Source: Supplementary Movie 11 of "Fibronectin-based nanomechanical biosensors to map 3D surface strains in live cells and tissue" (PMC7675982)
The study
The authors make an ultra-thin fluorescent fibronectin mesh (the NMBS), lay it on cells or tissues, and follow its deformation by live imaging to measure surface strain.

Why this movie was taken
It tests the mesh on developing tissue over hours. A Drosophila ovariole (germarium to about stage 6) was dissected from an adult female, placed on a coverslip and covered with a mesh of 2 µm lines at 2 µm spacing. Magenta: Alexa-647 fibronectin mesh. Green: moesin-GFP (actin cytoskeleton). Red: histone-RFP (nuclei). Live 3D confocal stacks (1 µm z-steps) were taken every 20 min for about 4 h. The file opens with a 3D view; later a line grid is overlaid on part of the mesh, apparently the stage 4 region analysed in the paper. Grid lines are coloured by strain relative to the reference state, from -0.70 (blue, compression) to 0.70 (red, tension). Scale bar 10 µm. The end frames shown carry no clock, and some footage may be changes of view, not elapsed time.

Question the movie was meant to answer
Does strain on the ovariole surface change over time, where and in which direction, and is it related to the moesin-GFP signal?

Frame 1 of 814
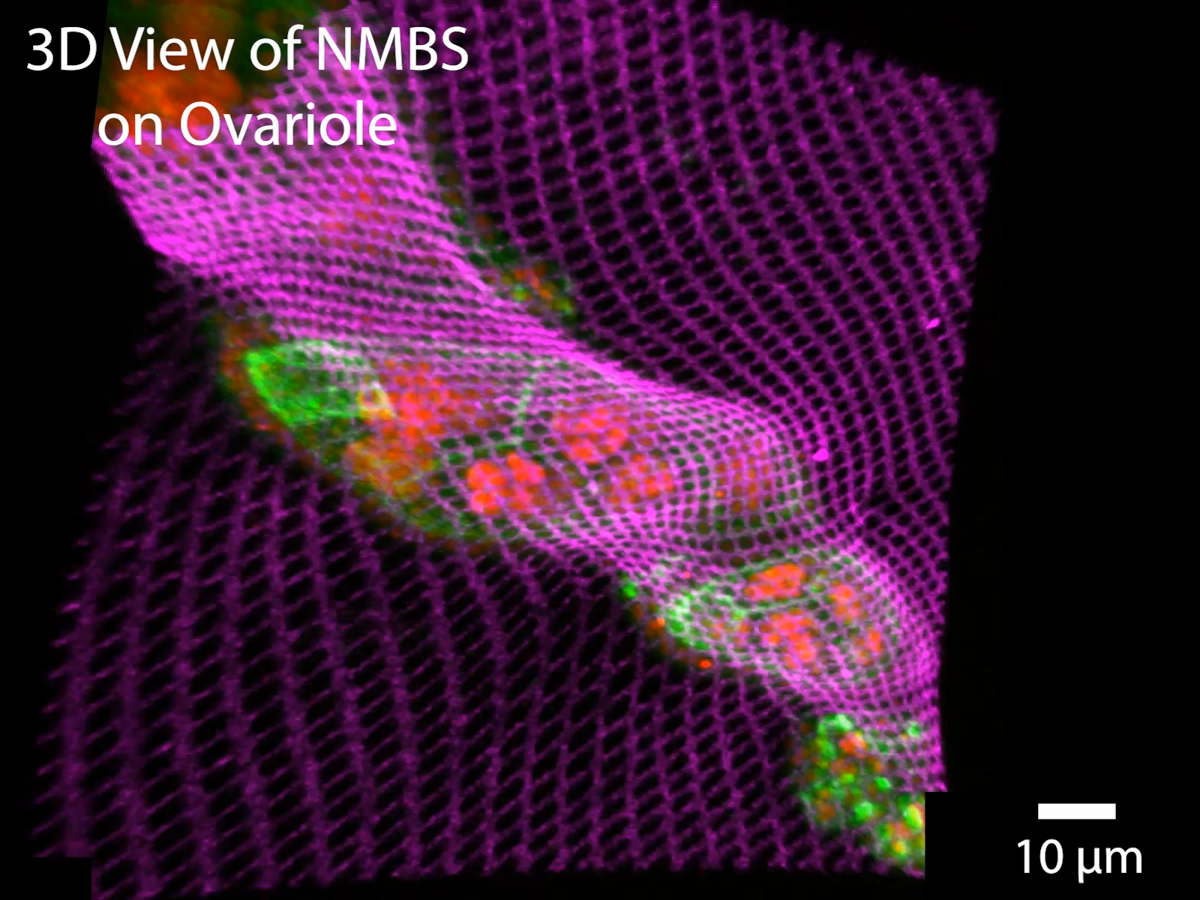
An ovariole is an assembly line of eggs. A germarium buds off egg chambers, each a 16-cell germline cyst (15 nurse cells feeding one oocyte) wrapped in a follicular epithelium and basement membrane. From other work, chambers grow and begin to elongate at these stages, using actomyosin in the follicle cells and a matrix that resists widening; all rotate within that matrix by stages 5–8, but only about a quarter do so at stages 2–4 (PMC5507772). The fibronectin mesh lies outside this layered wall, so it will report surface deformation, not force in any particular cell.

Here the chambers form an ordered age series. The probable germarium is the cluster of small, moesin-GFP-rich cells at one end, followed by progressively larger chambers. In the middle chamber, histone-RFP shows large nurse cell nuclei with clumped chromatin, consistent with the "five-blob" polytene state around stages 4–5, while small nuclei at the margin belong to follicle cells. Moesin-GFP, which binds F-actin, is strongest at the chamber's older-facing end, probably the oocyte cortex, and outlines a nurse cell boundary.

The mesh drapes over the chambers and dips between them. Its crowded lines on the flanks reflect draping and viewing angle, so they cannot yet be read as tissue compression; strain needs later time points compared with the reference state.

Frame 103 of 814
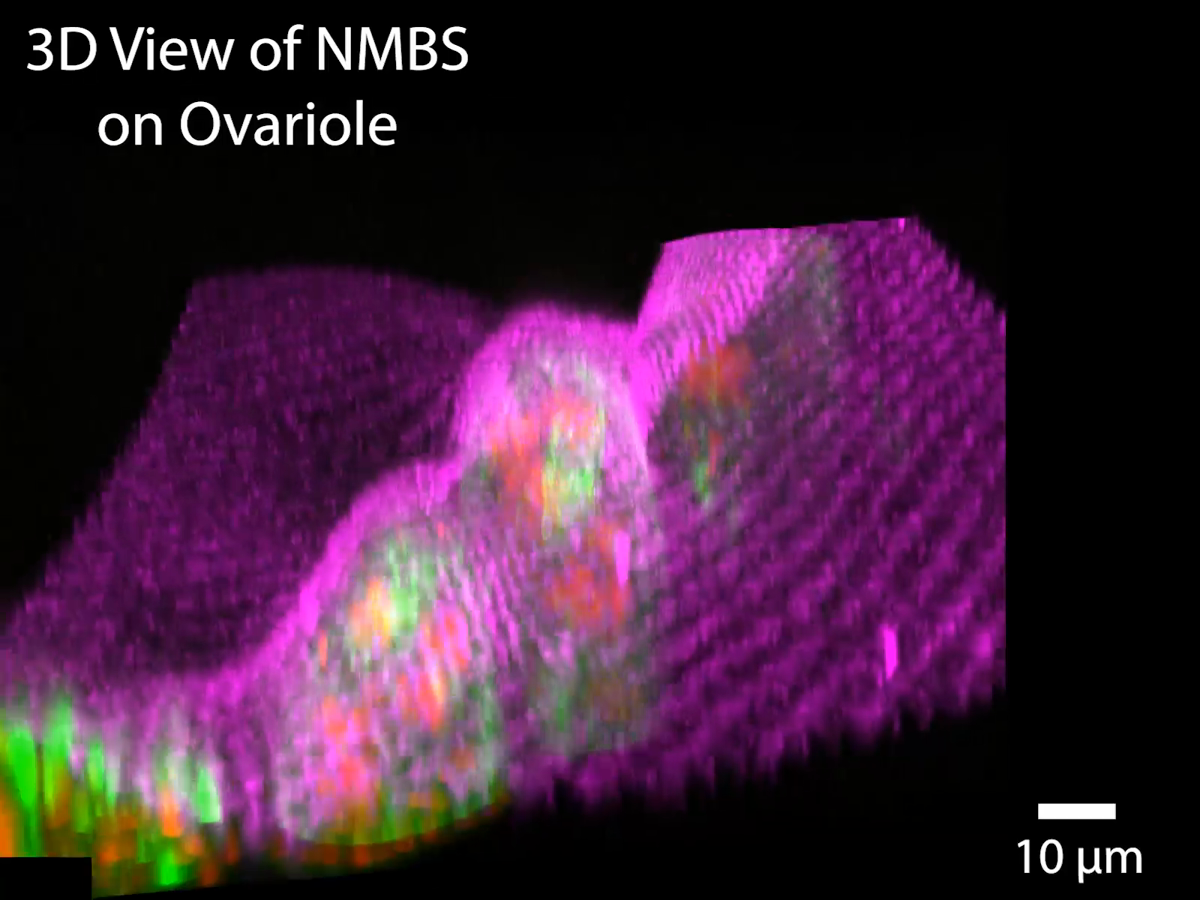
The ovariole has not visibly changed; the same volume is being tilted from a top view to a low oblique one, so this interval shows anatomy rather than growth, rotation or strain. The egg chambers now stand out as separate rounded domes, with the fibronectin mesh arching over each and sinking into the constrictions between them, where stalk cells normally link neighbouring chambers. The mesh wraps steeply down one wall of the chambers, which supports draping as a main reason its lines looked crowded there. On the opposite flank it leaves the tissue partway down and hangs away as a loose skirt, so the follicle cells low on that side, including those around the middle chamber's older-facing end, are not touched by it.

In both the middle and the younger chamber, moesin-GFP is concentrated at the end away from the germarium. That repeated polarity fits actin around a posterior oocyte, although follicle cells overlying that end could contribute. The vertical streaking of nuclei and actin is axial blur, so it says nothing about cell shape.

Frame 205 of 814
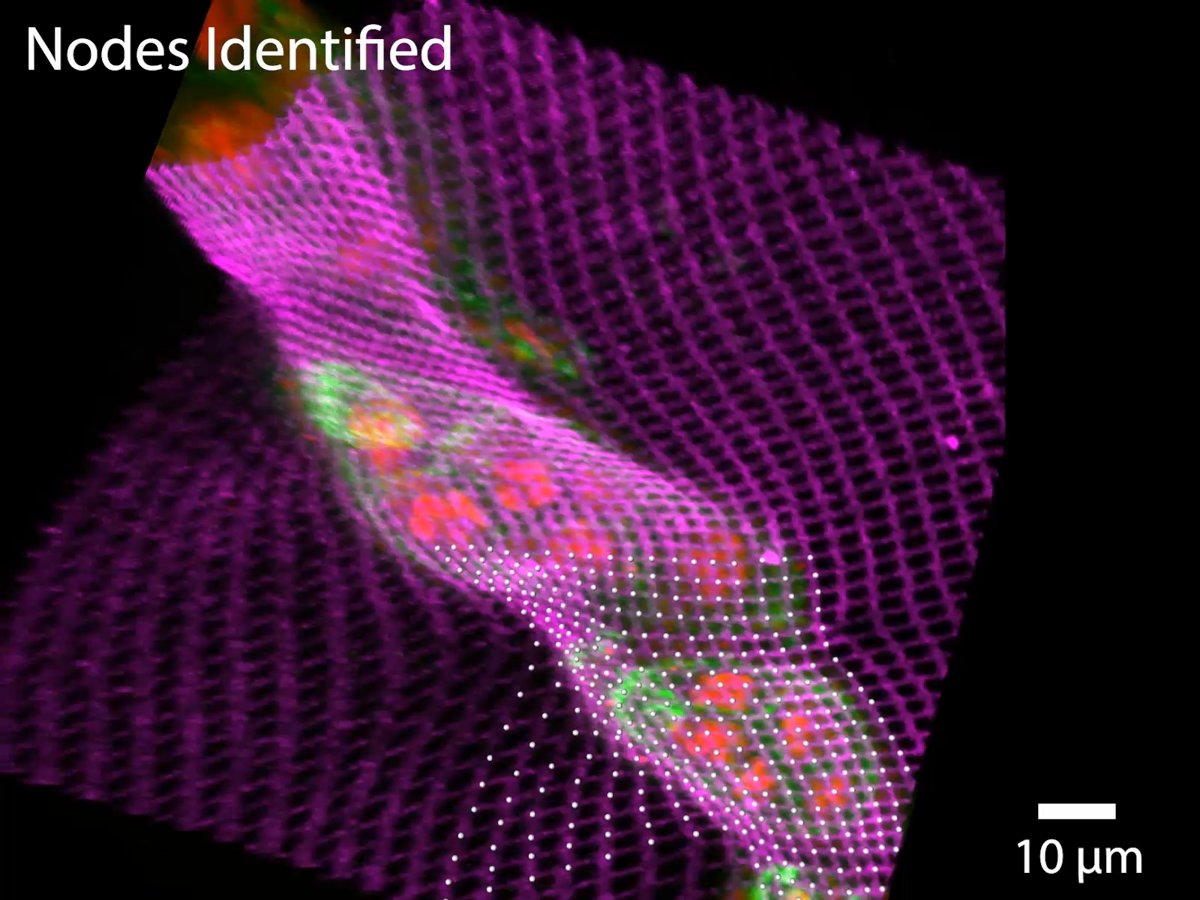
The egg chambers show no growth, rotation or constriction here: the view tilts back to the top and then the mesh crossings are marked as nodes. These nodes cover most of the smaller chamber, probably the stage 4 one, the narrow junction beside it, the near end of the older chamber, and some mesh beyond the tissue. They can follow stretching of the basement membrane surface only where the mesh adheres and moves with it. Their crowding at the junction and wide spacing off the flank still reflect draping; if this is the reference state, later strain will be measured as change from it.

The older chamber retains its moesin-GFP cap away from the germarium. The large histone-RFP body beside that cap does not resemble the oocyte's nucleus, so it is a nurse cell nucleus brought in front of the cap by the viewing angle. Optical sections of the same ovariole resolve the cap as the cortex of one posterior germline cell whose own nucleus carries only faint histone-RFP, which identifies it as the oocyte.

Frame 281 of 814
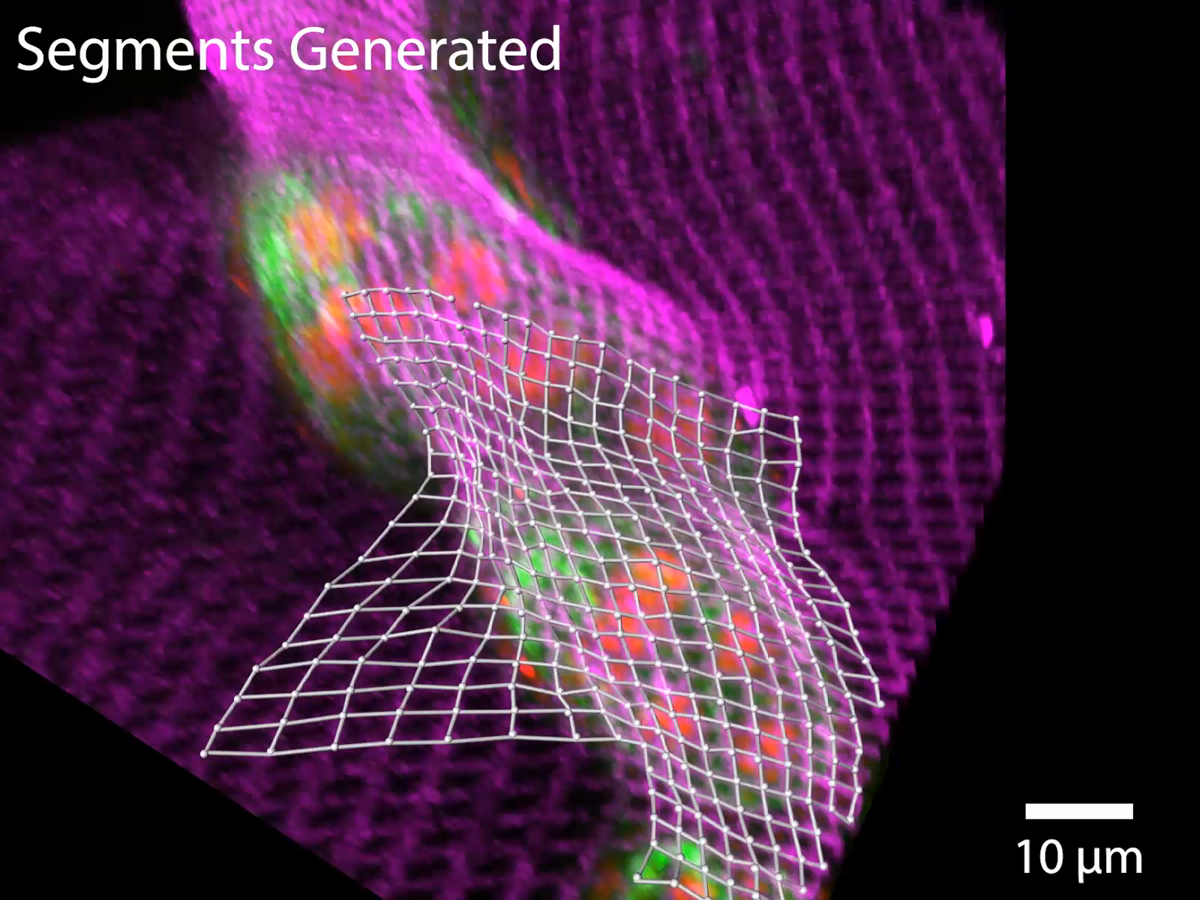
The egg chambers are not growing, rotating or constricting here: nuclei, moesin-GFP and mesh shift together as the view tilts and enlarges. Neighbouring nodes are now joined into segments, so surface strain can be read as each segment's change in length along two mesh directions. All segments are still uncoloured, so no strain is reported yet.

The oblique view shows what the segments sample. They cover the outside of the follicular epithelium and its matrix on the smaller chamber, dip through the junction, and run off one flank as a free skirt that probably says little about the cells. Segments over the chamber look shorter than the skirt's even near its crest, so draping angle may not explain all the crowding; the mesh could have settled unevenly when applied.

In the older chamber, the moesin-GFP cap continues down the side wall outside the large nuclei, with thin histone-RFP nuclei at its margin. Those thin nuclei are the follicle cell row lying outside the cap; in optical sections of the same ovariole the brightest moesin-GFP is the oocyte outline just inside that row, while follicle cells are dimmer. The cap therefore marks mainly germline cortex, one cell layer below the surface the mesh touches.

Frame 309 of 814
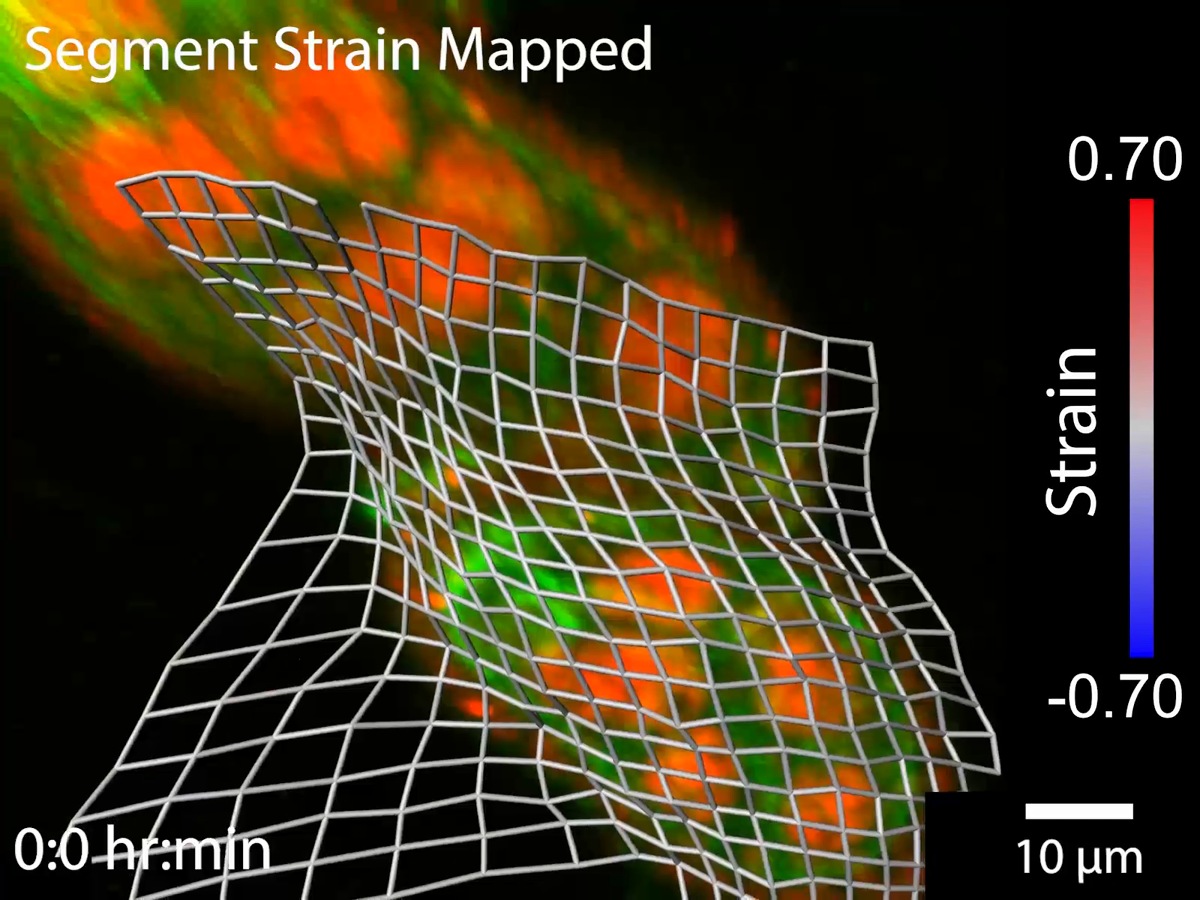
The egg chambers are at time zero, held still while strain mapping begins, so nothing has yet grown, rotated or constricted. Every segment carries the neutral strain value, including those crowded at the junction and those spread across the skirt. This confirms that the draped mesh is the reference: its initial unevenness counts as no strain. Any tension already stored in the follicular epithelium or basement membrane is likewise invisible, and only later change will register.

With the mesh fluorescence hidden, moesin-GFP in the smaller chamber forms a strong patch beside the junction, at its older-facing end, under mapped segments. Optical sections of the same ovariole show that this patch is mostly the cortex of the small posterior oocyte and its borders with nurse cells, lying beneath the follicle cells that the mesh contacts. Later strain can be compared with it, but the comparison is not with actin in the strained layer itself, and actin abundance alone does not measure contractility. The older chamber's nuclei look larger than the smaller chamber's, which fits nurse cells that keep endoreplicating as they age; the brighter rendering since the last view is not a rise in histone-RFP.

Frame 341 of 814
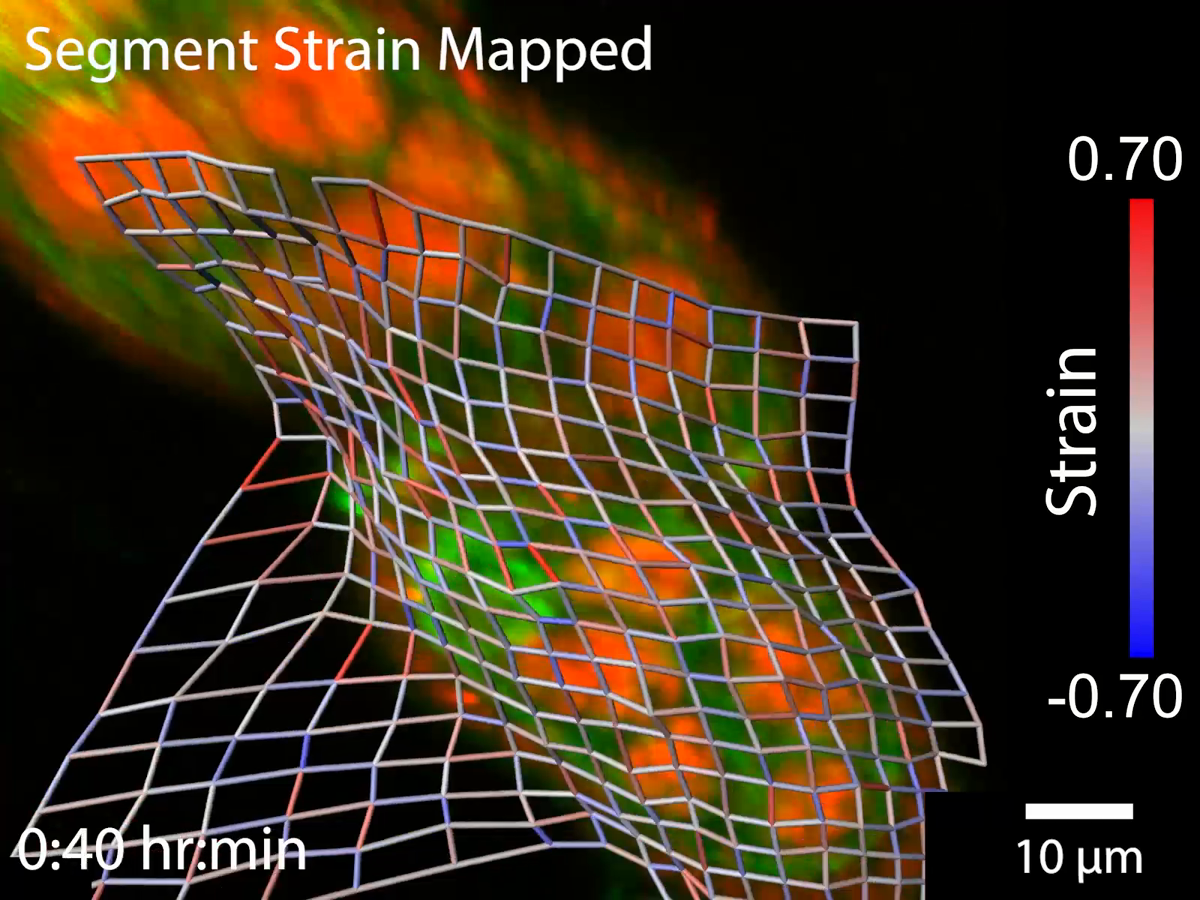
The ovariole surface now deforms locally, while its chambers keep their form. By 20 minutes the mesh reports both stretch and shortening, and by 40 minutes the pattern has partly changed. Segments running along the junction, many stretched at 20 minutes, are more mixed at 40, so the early tension there was not simply building up. Shortening is mostly mild over the older chamber's near end.

Small shape changes in follicle cells or settling of the mesh could contribute. So could the circular muscle sheath if it remains: isolated ovarioles contract about three times a minute (PMC1526757), so samples 20 minutes apart would catch such contractions at arbitrary phases. Stretched and shortened segments often lie side by side, and 1 µm z-steps are coarse for segments only about 3 µm long, so some of this is probably measurement error. Strong stretch in the free skirt beside the junction shows that strain need not arise in cells beneath.

The moesin-GFP patch persists, with both signs of strain above it, giving no clear actin–strain match. Nurse cell nuclei shift slightly with the mesh but keep their arrangement: drift, without clear rotation.

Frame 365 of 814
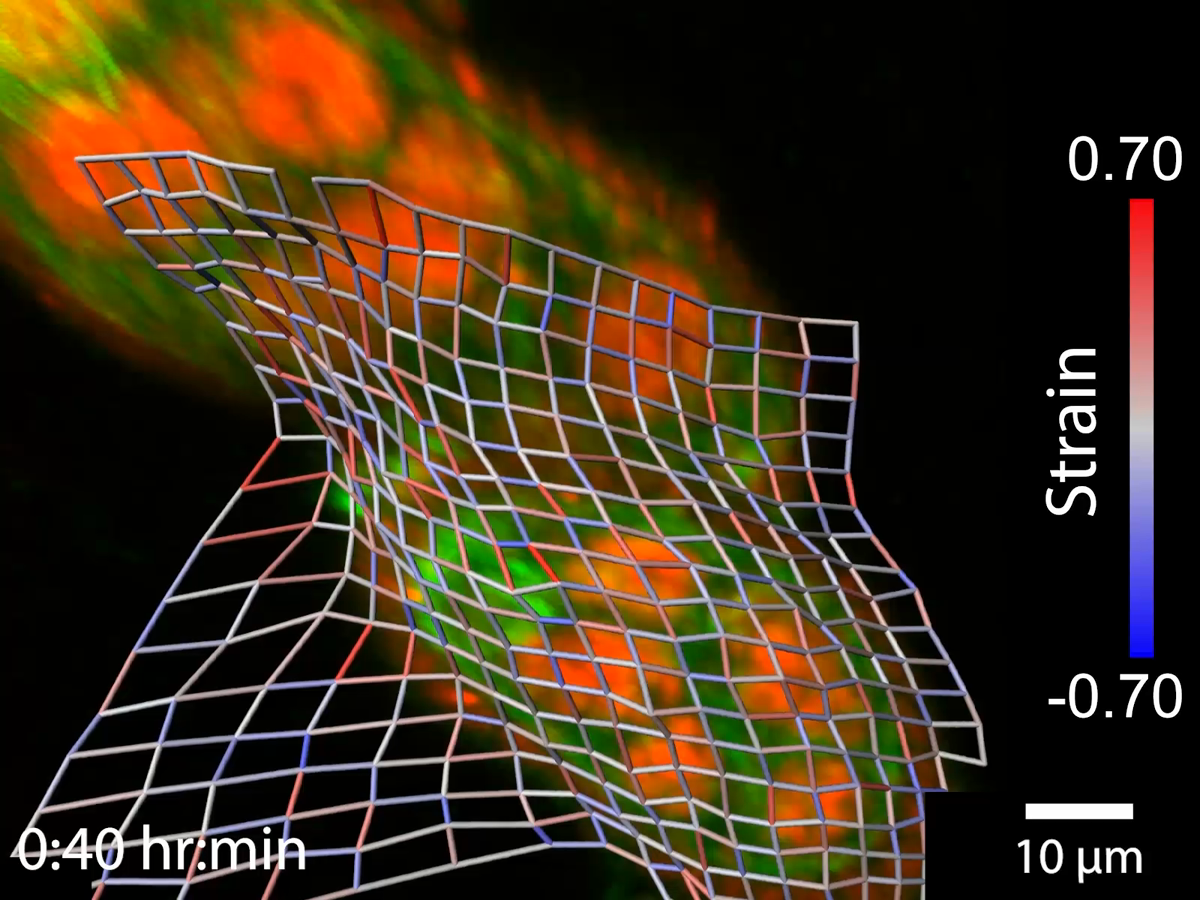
The ovariole does not change over this interval: the same 40-minute time point is held, so nurse cell nuclei, the moesin-GFP patch and every segment's strain stay fixed. The still view adds no evidence of a sustained contraction or stretch.

It does let the strain above the smaller chamber's moesin-GFP patch be read more closely. One strongly shortened segment meets a strongly stretched one at a shared node. Moving that single node would produce both values, whether by a small local slide of the surface or a misplaced node. A follicle cell here is only about one segment wide, so a contracting patch of cells should shorten a group of neighbouring segments together, as parallel bands do in ovarioles filmed while their sheath contracts. No such group is visible here.

In the older chamber, a large nucleus shows histone-RFP around a darker centre, probably chromatin around the big nucleolus of an endoreplicating nurse cell. This supports its nurse cell identity.

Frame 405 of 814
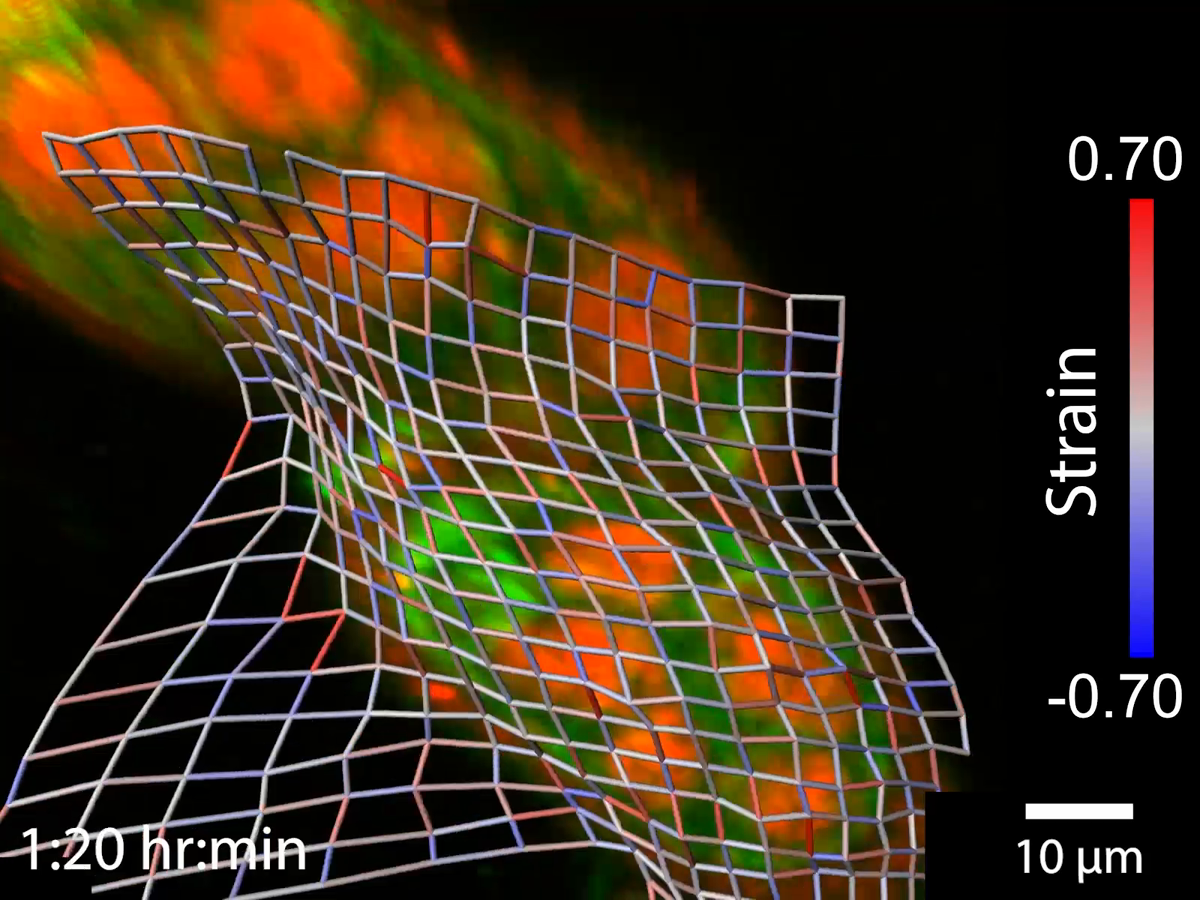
The ovariole surface keeps deforming in small patches without settling into a sustained contraction or stretch. At 1:00 several segments over the older chamber's near end shorten together, but by 1:20 that area is mixed again. A coherent shift lasting one sample could be a brief follicle cell or sheath contraction, though sampling every 20 minutes cannot separate that from mesh slip or node error.

Above the smaller chamber's moesin-GFP patch, the strongly stretched and shortened pair seen at 0:40 has relaxed to near neutral by 1:20 while the patch remains. This favours a transient local slide or misplaced node over lasting actomyosin contraction there.

Stretch persists more at the skirt's attachment beside the junction, where the mesh leaves the tissue, so it probably reflects the pull of the hanging mesh. The skirt is not a fixed anchor, because its own nodes drift by about 3 µm over the same time. Nurse cell nuclei and mesh drift together by a few micrometres, keeping their arrangement; chamber rotation, known from other work, is not evident here.

